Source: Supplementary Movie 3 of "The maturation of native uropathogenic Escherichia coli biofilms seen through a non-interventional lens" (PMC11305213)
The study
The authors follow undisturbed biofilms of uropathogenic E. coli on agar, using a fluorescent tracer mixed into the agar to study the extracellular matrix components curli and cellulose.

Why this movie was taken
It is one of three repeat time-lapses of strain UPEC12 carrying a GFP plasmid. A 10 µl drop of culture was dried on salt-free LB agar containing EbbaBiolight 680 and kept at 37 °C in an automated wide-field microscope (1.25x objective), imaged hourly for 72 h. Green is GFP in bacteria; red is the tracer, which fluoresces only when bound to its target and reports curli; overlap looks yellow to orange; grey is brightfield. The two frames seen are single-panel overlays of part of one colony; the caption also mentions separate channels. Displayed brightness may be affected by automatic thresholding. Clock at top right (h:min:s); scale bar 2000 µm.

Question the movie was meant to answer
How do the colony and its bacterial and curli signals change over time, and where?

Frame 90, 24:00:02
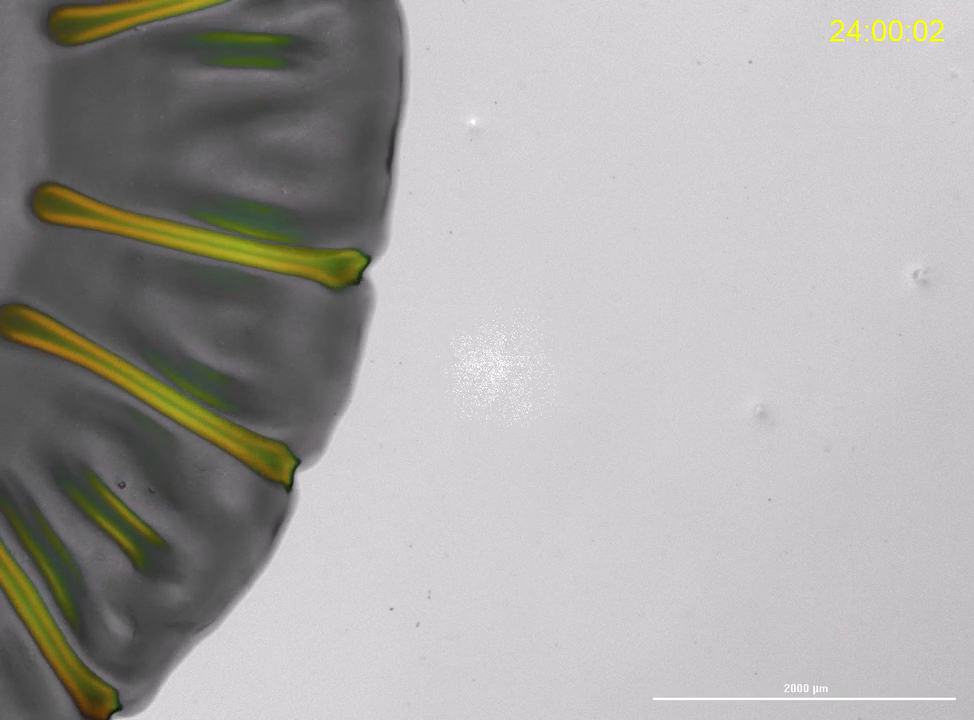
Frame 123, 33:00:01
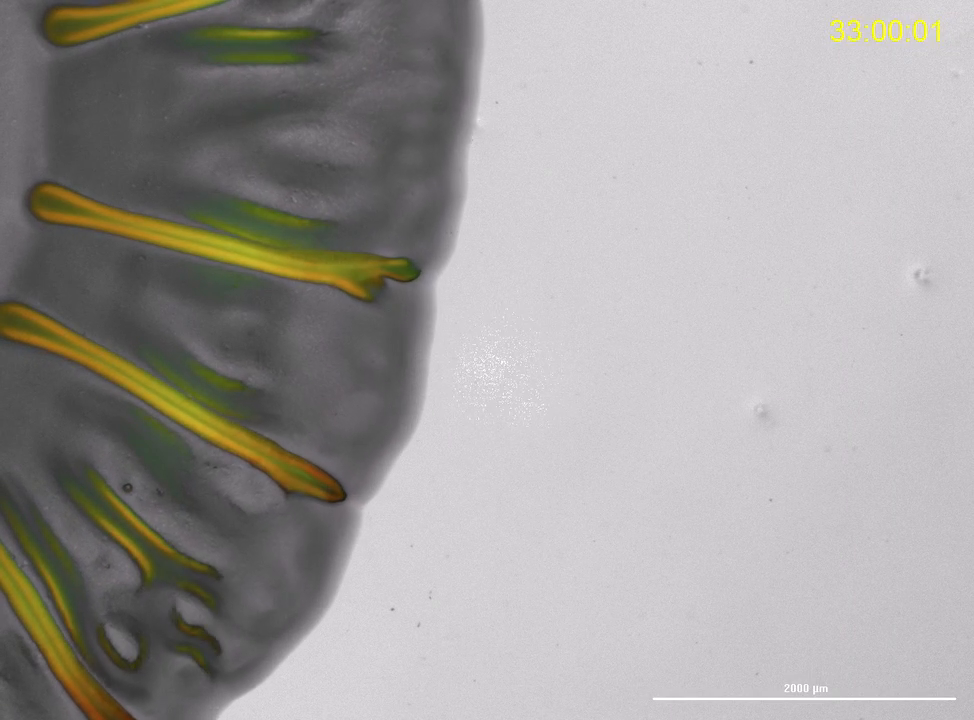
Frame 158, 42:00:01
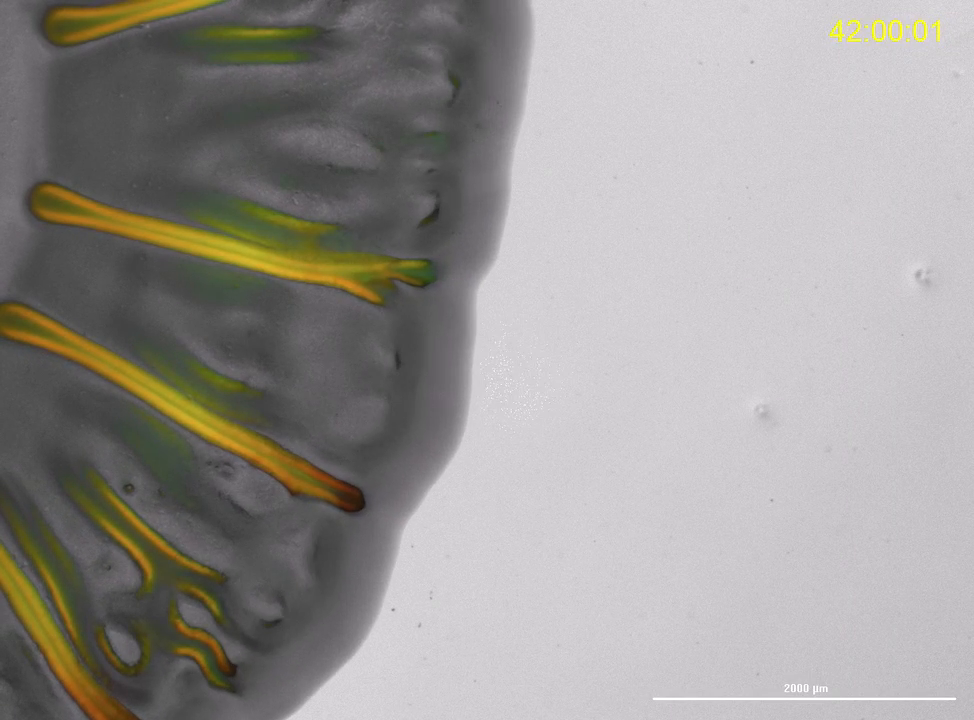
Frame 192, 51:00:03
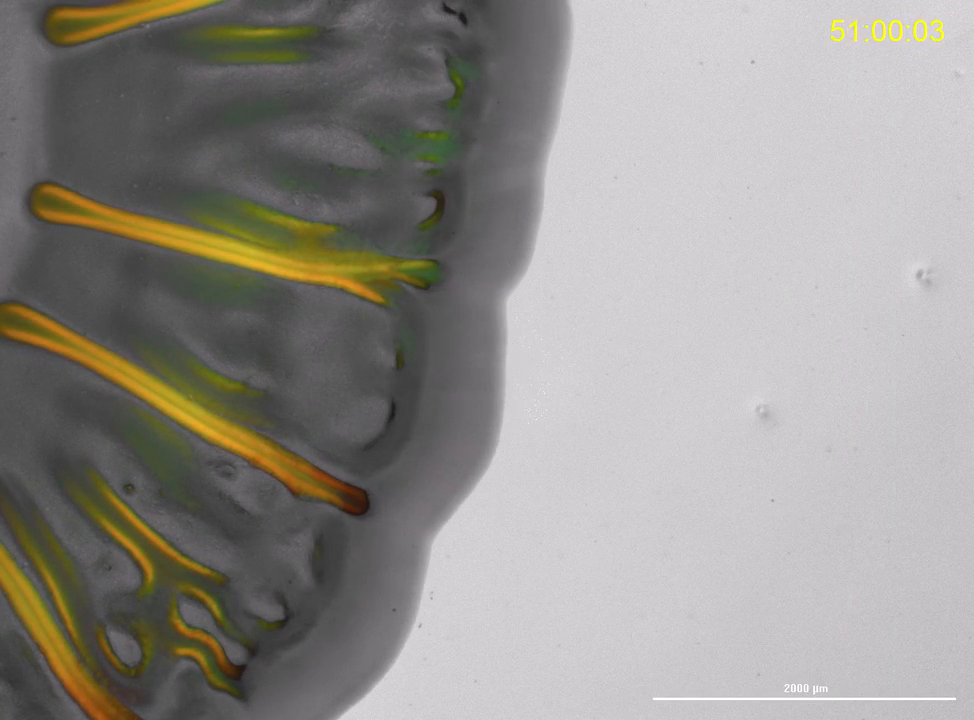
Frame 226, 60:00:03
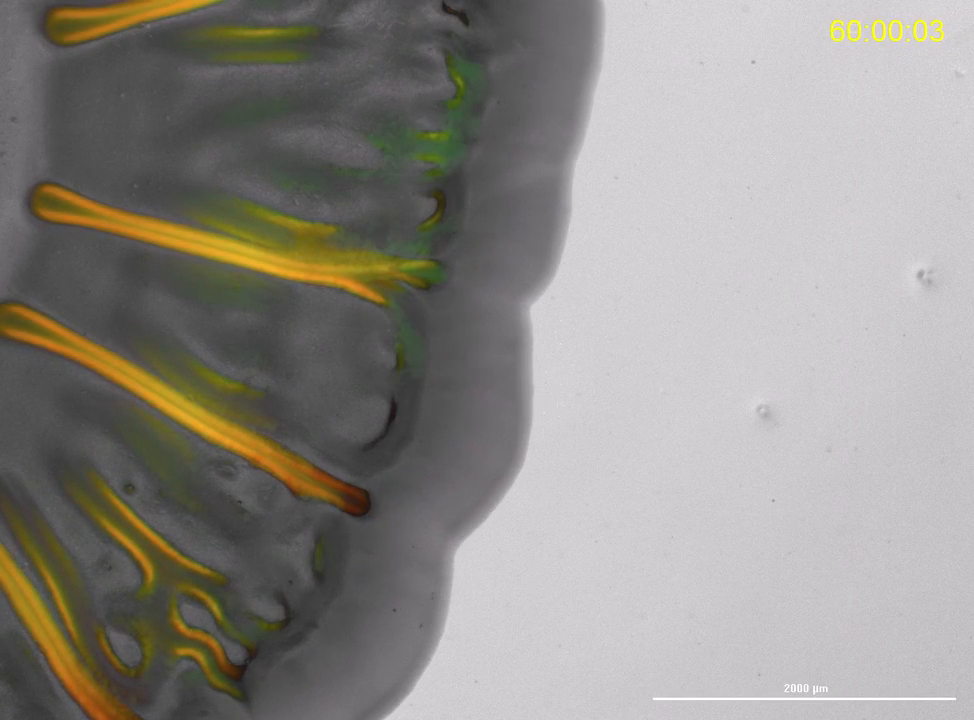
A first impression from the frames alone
Material added after about 28-29 h behaves as a different, non-buckling sheet, and the later creases appear to mark where the margin stood then. Seen in frames: between frames 100 and 108 both dominant fold tips in full view detach from the margin, losing their angular dark ends. A smooth strip then widens beyond them and never folds. By eye, the creases that sharpen from about 38-40 h lie close to where the margin stood at about 28-30 h, some ten hours earlier, and they stay there. Inference: the gradual loss of spreading speed may hide a discrete change in what rim cells build (less curli or cellulose, or a thinner layer). This would leave a fossil boundary that later buckles radially. The background does not mention such a boundary.

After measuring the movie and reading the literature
Biofilm's flat late rim, and its drifting border
After about a day these E. coli colonies stop extending a folded, curli-rich sheet and add a smooth rim, as the paper already says; the border between the two is not simply a mark left in place at the 28-30 h edge, because in all three repeats material near it was still being carried outward after that time.

The colony first spreads as a dark, folded sheet whose radial folds carry curli. The reader noticed that after about 28 h the folds stop reaching the edge, a smooth strip appears beyond them, and later creases lie near the old edge. All of this is in the pixels. Both tips measured stay against the margin until 24-26 h, then fall behind, by 263-290 µm at 40 h and about 800 µm at 72 h. Texture at 72 h drops from about 6 to below 2 between material passed at 28 h and at 36 h, and edge speed falls from 71 to 46 µm/h between 24 and 30 h. All three repeats show this; late sharpening of creases is seen in two of three.

The interpretation is half right. A change in what the rim builds is supported mainly by the source paper, which names an outer region, seen only after 24 h, of GFP-positive bacteria without matrix expression and a sharp end of curli signal there. The movie overlay hides this GFP. Whether less matrix, less thickness or less compression keeps the rim flat is untested.

The fossil-edge claim needs narrowing. In fixed coordinates the border overlies the margin of about 30-33 h. But the sheet was still moving. Of 72 brightfield points seeded 80-150 µm behind the 28 h edge, 41 passed a forward-backward check and 39 of those ended beyond the 28 h contour, at median margin hours 31-34, where the border lies; agar debris moved at most 15 µm. All six usable tip windows, of seven, agree in direction.

Several measurements limit this. Points 150-260 µm behind the edge moved less, and only 21 of 64 passed the 28 h contour. From 24 h only 13 of 72 near-edge seeds survived and they ended short of the border. Tip displacements of 391-542 µm therefore include fold lengthening, and the border is best dated to about 24-28 h, not earlier. Some tracks were captured by the moving edge. Shape gives no independent date, since successive margins are nearly parallel. The error in the reader's reading is thus modest, about 0.1-0.3 mm.

The closest outside work, on E. coli AR3110, describes fast spreading, buckling, then slowing, drawn as radii on the final colony. What remains new is small: near-border material keeps moving after the paper calls the intermediate region complete, a shift its width measurements show only as a non-significant rise. Beads followed across the border from 20 h, in wild type and matrix mutants with height imaging, would test it.

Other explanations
1) True in-place fossil of the 28-30 h margin, about 10%. For: lab-frame overlap, and the discrepancy is only about 0.1-0.3 mm. Against: 39 of 41 tracked near-edge points and 6 of 6 usable tips kept moving outward.
2) Gradual slowing and maturation, no discrete switch: about 25% as a contributor. For: smooth speed decline after 30 h; the detected border shifts from margin hours 22-29 at 36-40 h to 31-33 at 72 h. Against: the 36-41 h strip remains smooth for over 24 h.
3) The rim is flat because stress is low there once expansion slows, not because its composition differs: about 25% as a contributor; untested.
4) Display threshold, below 5% for the border itself. The overlay does hide rim GFP that Fig. 4A and 6A show, so colour loss in the movie alone misleads; the texture step is mostly a brightfield feature and the published 2-photon data show a sharp curli limit.
5) Drift, below 2%: debris control 1-15 µm over 28-72 h; mmc3 jolt near 44-46 h corrected.

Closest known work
PMC11305213 (source, opened): same border, timing and no-ECM outer region. Left as new: only the tracking (near-border material still moving after 28 h, 3 of 3 repeats) and the crease timing (2 of 3).
PMC8579398 (passages opened), nearest outside paper: E. coli AR3110 on agar; rapid spreading, delaminated buckles, then slowing (35-67 h), each transition drawn as a radius on the final colony. Same kind of speed transition and time-to-radius mapping; the passages read do not describe a curli-poor rim or a carried border.
PMC8605384 (passages opened): Salmonella on Ebba680 agar, same regions and fringe; no margin-time mapping in the passages.
PMC3936827 (opened): corona inside agar on plastic; different phenomenon.
PMC6453567, PMC7023499, PMC6119863: not opened, abstracts only (wrinkling mechanics; expansion under starvation; stratified matrix).

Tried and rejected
Withdrawn after the added test: my earlier estimate of 0.4-0.5 mm transport and of deposition at or before 24-26 h. It rested on colour-defined tips, which can lengthen; brightfield tracking gives smaller values, and the backward tracker gave medians of 181-244 µm from 28 h (9, 15 and 13 of 16 points per movie) and 311-339 µm from 24 h (only 5-7 points).
Unique-contour test failed: border scatter about each hourly margin is nearly flat (main 121-150 µm, 16-70 h) and in the other two is smaller for later contours, so shape cannot date the border.
Circle fits were worse than isochrones, but that shows only a shared scalloped shape.
Texture-threshold border in mmc3 unreliable. Optical flow gave no output. Tip window mmc2 y 40-160 and gap trace mmc2 tipC not relied on. Margin in the main movie is disturbed at the bright patch.

